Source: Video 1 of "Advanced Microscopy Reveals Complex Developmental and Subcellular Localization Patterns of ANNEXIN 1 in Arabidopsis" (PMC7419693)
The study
The authors made Arabidopsis plants stably expressing ANN1 fused to GFP under the native ANN1 promoter (proANN1::ANN1:GFP). They use several kinds of fluorescence microscopy to follow the protein in seedling organs, tissues and cells. Annexins are proteins that bind membrane phospholipids in a calcium-dependent manner.

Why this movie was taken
It is part of the long-term imaging of living primary roots growing in medium inside a light-sheet microscope (Z.1, 20x detection objective), in their natural orientation to gravity. Each frame is a maximum intensity projection of a Z-stack. Green is ANN1-GFP; there is no other marker and no treatment. The root was filmed in three fixed views aligned along its growth direction; this is the first view, covering the most distal part, and shows a single panel. The methods give 5 min between time points, but the movie's frame count does not match this exactly, so use the printed clock, which runs from 0.5 h to 6.1 h. Scale bar 50 µm.

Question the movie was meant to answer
Where is ANN1-GFP found in the growing root, and does its level differ between cells, regions or times?

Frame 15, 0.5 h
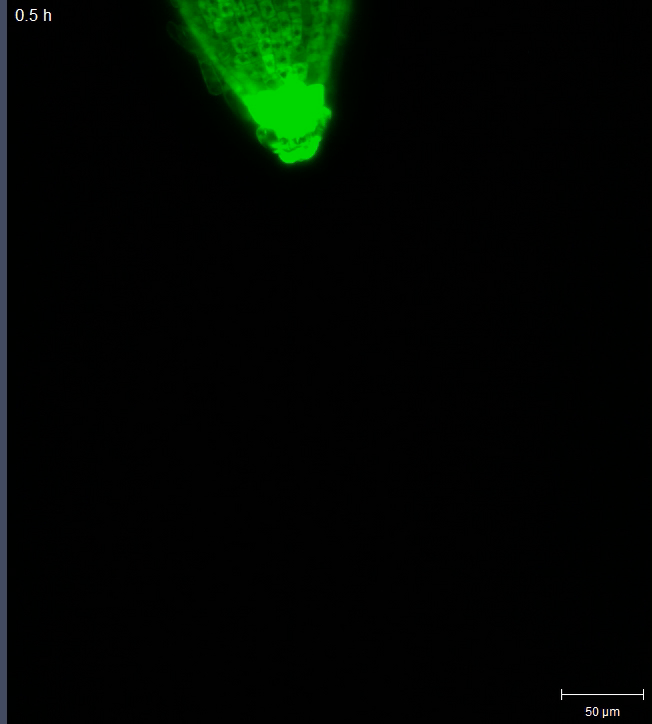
The growing tip of an Arabidopsis primary root is advancing through its medium, with only about its last 100 µm in view so far. The root cap forms the apex: the central columella senses gravity, and the lateral root cap sheathes the flanks of the meristem. Behind it, dividing meristem cells feed files of cells that later elongate, and this elongation pushes the tip forward. Old cap cells are shed as new ones form beneath them.

ANN1 is a soluble protein that can bind membrane phospholipids when calcium rises, so it can move between cytosol and membrane. Because the fusion runs from its own promoter, its signal reports both where the gene is active and where the protein accumulates.

At 0.5 h, ANN1-GFP is already strongly unequal between tissues. It is densest in the central cap, probably the columella and neighbouring cap cells, where the signal is saturated, so further rises there would be hidden. The outermost cap cells show dark gaps, probably vacuoles or other organelles that exclude the protein. The small cells sheathing the meristem, probably lateral root cap, are weaker and uneven; many have labelled cytoplasm around a compact dark centre, probably the nucleus. Faint, loose cell outlines on one flank look like lateral root cap cells detaching.

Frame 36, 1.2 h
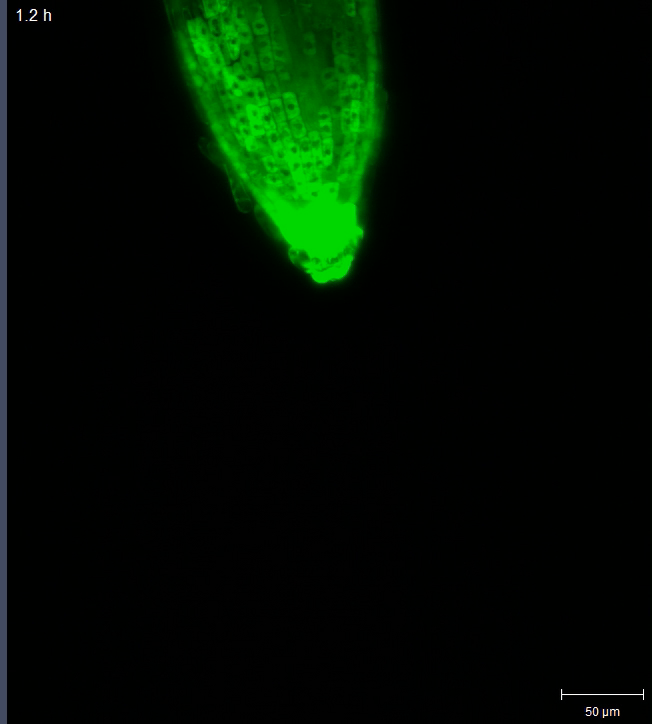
The root drives its tip about 75 µm deeper in 0.7 h, a steady rate near 105 µm/h, with a slight sideways drift. The visible tip moves almost as a unit: the loose cap cells keep nearly the same distance from the apex, so they are still attached. The push therefore comes mainly from cells elongating farther back, out of view.

The ANN1-GFP pattern travels with the tissue. The cap stays saturated, and its outer cells keep their dark gaps. More of the sheath around the meristem is now exposed: strongly labelled cells, probably lateral root cap, sit beside dimmer neighbours, while the deeper centre is weaker. In many cells ANN1 fills the cytoplasm around one compact dark spot, which supports exclusion from the nucleus, although the nucleolus alone is possible.

The sheathing cells brighten gradually. ANN1 may be accumulating there, but they are also moving away from the dimmer margin of the imaged field, so better illumination or focus could explain it.

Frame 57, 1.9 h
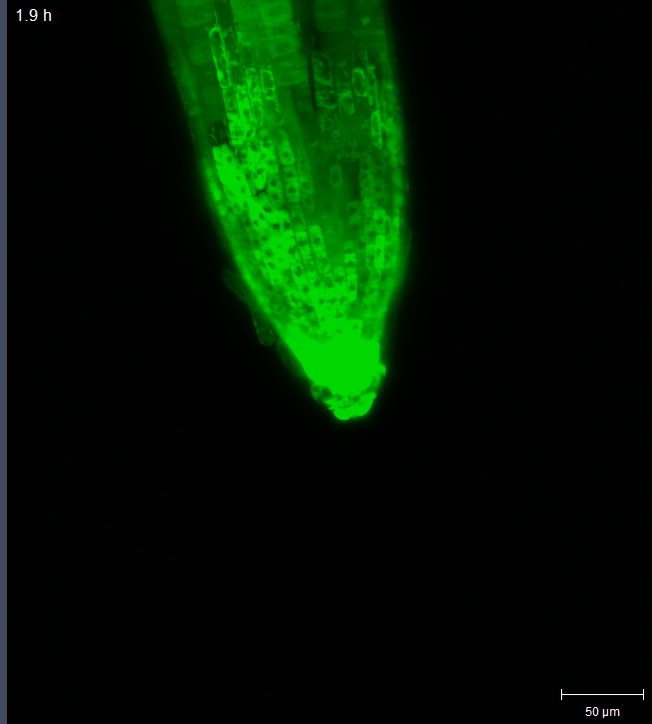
The root keeps advancing by about 85 µm in 0.7 h, near 120 µm/h. Recognisable cell pairs in the distal 100 µm keep almost the same distance from the apex, so that region barely stretches and the main push still comes from farther back.

About 250 µm of root is now visible, and the older zone differs from the tip. Here ANN1-GFP outlines scattered, elongated cells around large dark interiors, the pattern expected when a growing vacuole presses cytoplasm to the edge; membrane binding could add to it. These patchy cells lie over broader, evenly dim files, so they are probably ageing lateral root cap over epidermis, and the sheath thins toward its older end.

Nearer the tip, cap cells keep filled cytoplasm and compact dark spots. Some outer cells brighten further, but position in the light sheet could still contribute. The loose cap cells remain attached.

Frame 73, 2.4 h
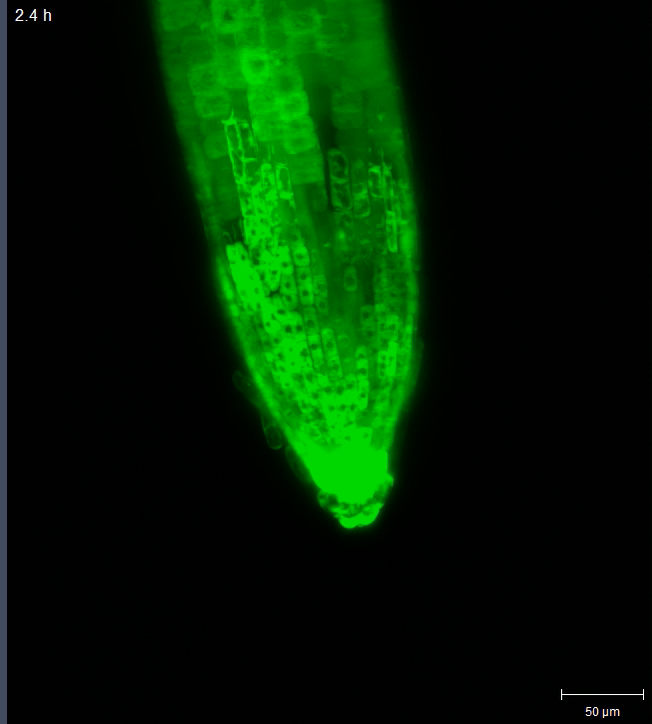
The root keeps pushing its tip forward at about 120 µm/h, covering 65 µm in just over 0.5 h, similar to before. The uppermost recognisable lateral root cap cells, about 240 µm from the apex, have moved less than 10 µm farther from it. The distal tissue therefore extends slowly, by roughly 3%, and most of the push still comes from faster elongation behind.

The root now exposes epidermis beyond the ragged edge of the cap. These broad, blocky cells carry less ANN1-GFP than the cap but differ among themselves: a brighter file lies beside dimmer ones, and several cells show a labelled rim around a darker centre, probably nucleus or vacuole. Trichoblast and atrichoblast identity might explain the difference, but so might depth.

The cap edge travels with the tissue, its uppermost cells reduced to thin outlines. In other work lateral root cap cells die and are cleared before they fully enter the elongation zone (PMC11556792); here I see no clear loss. The apex remains saturated.

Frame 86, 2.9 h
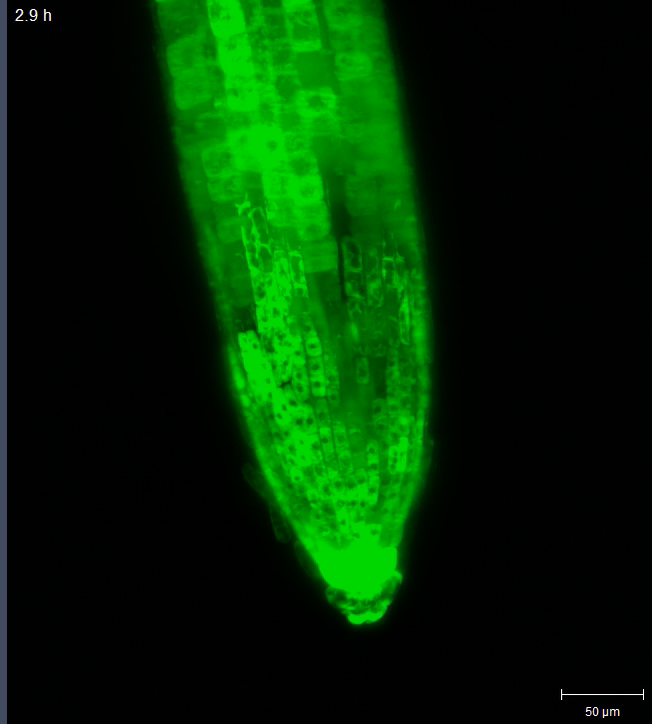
The root advances another 60 µm or so, near 130 µm/h, slightly faster than before, and the growth gradient behind the tip is now clearer. The cap edge, about 250 µm from the apex, falls only some 5-6 µm farther behind it, whereas epidermal cells just beyond fall about 8-10 µm behind. These older epidermal cells are therefore probably stretching faster, as expected where cells leave the meristem, but still too little to supply the main push.

ANN1-GFP brightens in some of these epidermal cells, while neighbours at the same level stay dim. One file now nears saturation. A general illumination change would not easily produce such sharp cell-to-cell differences, so ANN1 abundance probably differs between cells. The rise itself is less certain, because these cells are also moving through the light sheet.

The uppermost lateral root cap cells still hold complete thin outlines around large dark interiors. The outlines waver over a few minutes without any lasting break, probably because the thin cytoplasm moves, so collapse is not shown here. The apex remains saturated and the loose cap cells still travel with it.

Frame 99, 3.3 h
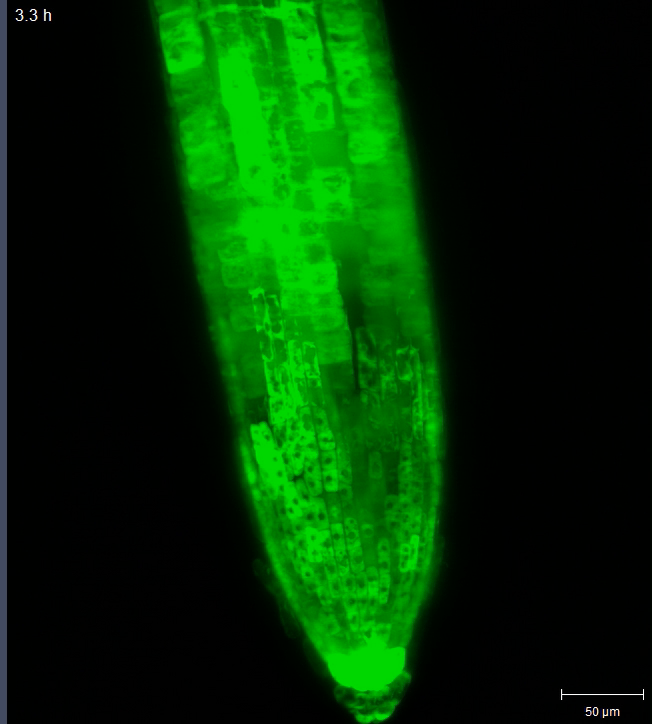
The root keeps growing, its tip advancing about 60 µm at close to 135 µm/h. Elongation behind it is still graded: the cap edge falls roughly 5-7 µm farther from the apex, and epidermal cells 50-100 µm beyond it about 10 µm. More mature cells now enter view, with ANN1-GFP in rims and a network around darker spaces, plus a thin bright line at a cell end. They are probably enlarging their vacuoles, leaving cytoplasm in peripheral layers and strands.

Epidermal differences persist. One file now saturates along several cells, and cells in other files brighten, yet at least one dim cell stays dim beside them.

The outermost cap cells appear to lose signal gradually, revealing more dark gaps beyond the still-saturated central cap. This is probably weaker illumination near the edge of the imaged field rather than ageing: in the neighbouring view of the same root, the cap already looked like this 3 h earlier when it lay at that view's lower edge. These cells remain attached, as do the loose flank cells.

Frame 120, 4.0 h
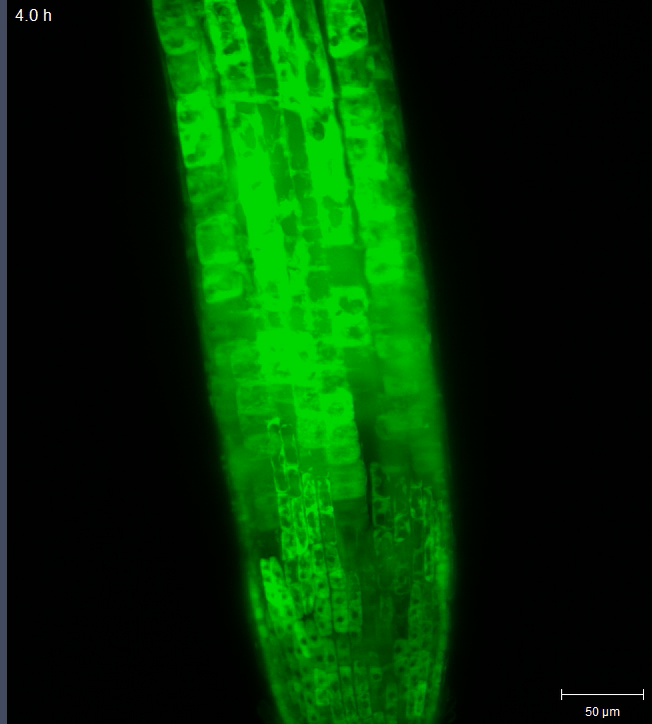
The root's elongation gradient is now directly visible, with cells stretching faster the farther they are from the tip. While the distal cap cells advance about 83 µm, a dim epidermal cell moves only about 70 µm and a transverse bright line farther back about 55 µm. The tissue between those two lengthens by nearly 20%, against about 10% from cap edge to dim cell and 5% within the upper cap. These older cells are probably entering rapid elongation; many show ANN1-GFP in strands and rims around large dark spaces, consistent with growing vacuoles.

The advance is not steady: the distal tissue slows from about 135 to 105 µm/h near 3.7-3.8 h, then recovers to about 125 µm/h. The mature zone in the neighbouring view does not slide back, so elongation itself probably slackened briefly; the cause is not visible.

The apex has left view, and cap cells near the lower field edge dim together, probably from weaker illumination. At the cap's upper edge, well inside the field, one cell's outer outline thins and disappears, possibly the start of collapse. A second epidermal file saturates, perhaps by position, but the dim cell beside it stays dim, so cell-to-cell differences in ANN1 remain better supported than changes over time.

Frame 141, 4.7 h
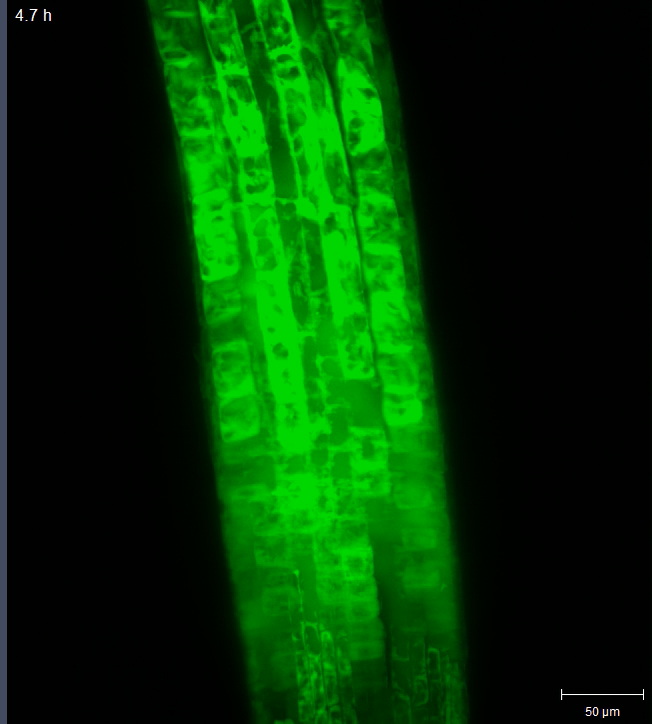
The root's elongating cells are lengthening along its axis without visibly widening, and their vacuoles are probably enlarging. One strongly labelled epidermal cell at the flank grows from about 44 to 53 µm, roughly 20% in 0.7 h, at nearly constant width. The tissue between the transverse line and the dim cell gains a similar 20%, against about 10% from dim cell to cap edge, so the gradient holds as the cap edge advances at about 130 µm/h, back to its earlier pace.

ANN1-GFP now shows more rims, strands and round dark spaces in the older cells. Dark spots also appear in a previously saturated file, probably nuclei or vacuoles; dilution during expansion could reveal them, but so could changed illumination. The dim cell lengthens too, so high ANN1 is not obviously required for this growth.

The uppermost lateral root cap collapses further: the second of its two side-by-side leading cells also loses its outer outline by about 4.5 h, leaving only a thread along their shared border. Cells just below keep theirs although they lie nearer the dim field edge, so illumination does not explain the loss. Programmed death is likely, since in other work these cells die and are cleared at the start of the elongation zone (PMC11556792), but nothing here reports death directly.

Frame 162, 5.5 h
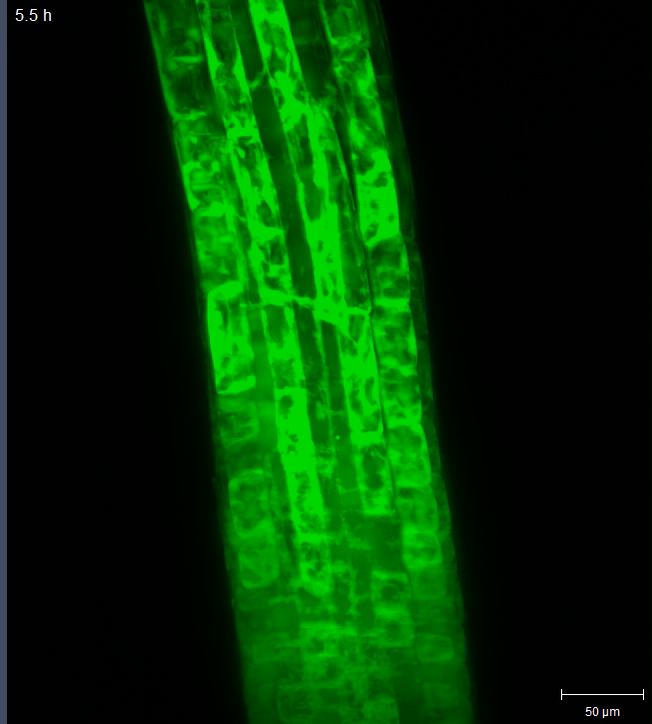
The root's older epidermal cells keep elongating at a sustained pace: the flank cell followed earlier grows from about 54 to 65 µm, another 20% in 0.8 h at nearly constant width, and the stretch from the transverse line to the dim cell gains a similar 20%. The cell just below the dim one gains only about 10%, so the gradient persists even though the cap has now left view.

Cytoplasm in the strongly labelled cells is opening into rims, strands and rounded gaps, probably as vacuoles enlarge. Dense ANN1-GFP masses shift within cells over about ten minutes, including one that briefly fills a cell end beside the transverse line, then thins. Cytoplasmic streaming probably carries the protein, rather than synthesis changing its amount.

Long dim files still alternate with bright ones. Hair and non-hair identity could explain this, but the movie cannot confirm it. Cells nearing the lower field edge dim more than 20% stretching would dilute them, so illumination probably contributes.

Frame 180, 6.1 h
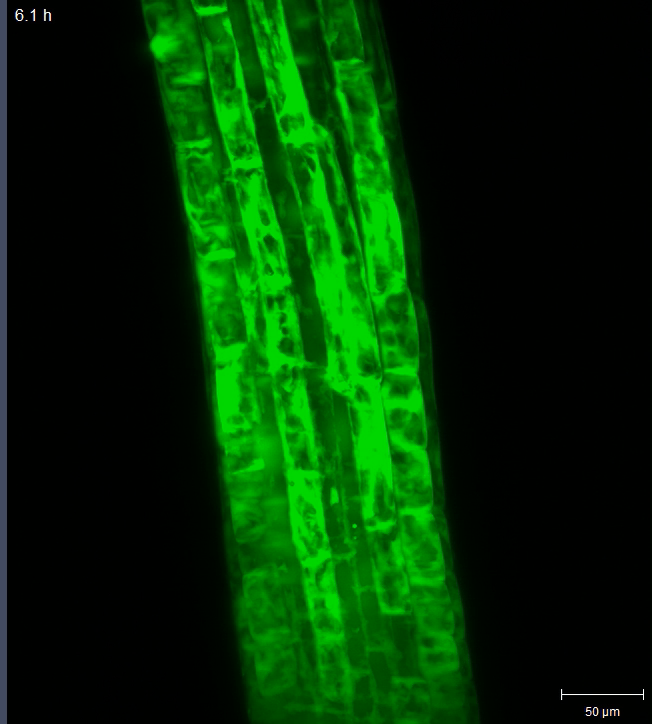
The epidermis keeps elongating without visibly widening, and the older cells do most of the stretching. The flank cell followed earlier lengthens from about 65 to 75 µm, or 15% in 0.6 h. The tissue from the transverse line to the dim cell gains a similar 15%, and a strongly labelled cell just behind the line gains about 18%.

Cytoplasm keeps redistributing: a dense ANN1-GFP mass fills the rootward part of a central cell within minutes, while elsewhere dense masses break into strands and rims around rounded spaces. This supports streaming and vacuole growth over synthesis.

On the oldest visible flank, roughly 800 µm from the now-hidden apex, an epidermal cell is probably starting a root hair. ANN1-rich cytoplasm lies along its outer wall from about 5.8 h, condenses near 6.0 h into a compact body about 20 µm above the cell's rootward wall, and the surface there bulges by 1-2 µm. In the companion films of this line, ANN1-GFP likewise gathers at the bulge before a hair grows out. A passing mass is less likely, though no hair has yet extended.

Long dim files still lie beside bright ones. In the neighbouring view of this root, hairs emerge from the bright files and none are seen on the dim files between them, so hair-cell identity probably underlies the difference.

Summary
The Arabidopsis root tip advances because cells behind the meristem elongate, while the cap and young tissue are carried forward almost as a unit. The tip quickened gradually from about 105 to 135 µm/h between 0.5 and 3.3 h, then left view by 4.0 h. The whole distal tissue slowed to about 105 µm/h near 3.7-3.8 h and recovered by about 4.1 h. From 2.4 h, the exposed epidermis showed a growth gradient: tissue near the cap edge lengthened by a few percent per interval, whereas older tissue gained 15-20%. One flank epidermal cell grew from about 44 to 75 µm between 4.0 and 6.1 h without visibly widening.

ANN1-GFP was densest in the central cap, strong in many lateral root cap cells, and uneven in the epidermis. In small young cells it filled cytoplasm around a dark spot, probably the nucleus. In elongating cells it occupied rims and strands around large dark spaces, probably enlarging vacuoles. From about 5 h, dense masses shifted within cells over minutes, suggesting streaming. The fixed view followed successively older tissue, so much apparent change reflects developmental position.

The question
The movie answers the question partly. Location and regional differences are clear: the central cap has the strongest ANN1-GFP signal (0.5-3.3 h), many lateral root cap cells are strongly labelled (1.9 and 3.3 h), and epidermal cells at the same level differ sharply, with long bright and dim files side by side (4.7 and 6.1 h). Within cells, ANN1-GFP follows the cytoplasm; plasma membrane binding cannot be separated from a thin cytoplasmic layer.

Changes in level over time are not settled. Saturation hides rises in the cap, and position matters: where two views of this root overlap, the same tissue at the same time looks up to about half as bright at the lower edge of one view as in the other. Vacuole growth also redistributes the protein. Redistribution within cells is visible, but synthesis or loss is not demonstrated.

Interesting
1. Bright epidermal files often lie beside dim ones. In the neighbouring view of the same root, hairs emerge from bright files and none are seen on the dim files between them, so ANN1-GFP is probably stronger in hair-forming cells. Whether each cell makes more ANN1 or simply holds more cytoplasm is open. Cross the line to a hair-fate reporter and normalise to a free cytosolic fluorescent protein under a uniform promoter.

2. The two uppermost lateral root cap cells keep their outlines until about 3.7 h, then lose them one after the other, leaving a thread by about 4.5 h while cells below persist. This happens inside the well-lit field, so collapse is well supported. Programmed death at the cap edge is likely, since wild-type cap cells die there in other work (PMC11556792), but is not reported here. Add propidium iodide and a cell-death reporter, and test mutants such as *smb*.

3. ANN1-rich cytoplasm gathers at the outer wall of an older flank cell from about 5.8 h, condenses near 6.0 h, and the surface bulges by 1-2 µm. This is probably root hair initiation, where calcium might recruit ANN1; confidence is moderate because no hair extends before the end. Film longer with a membrane marker and a calcium sensor.

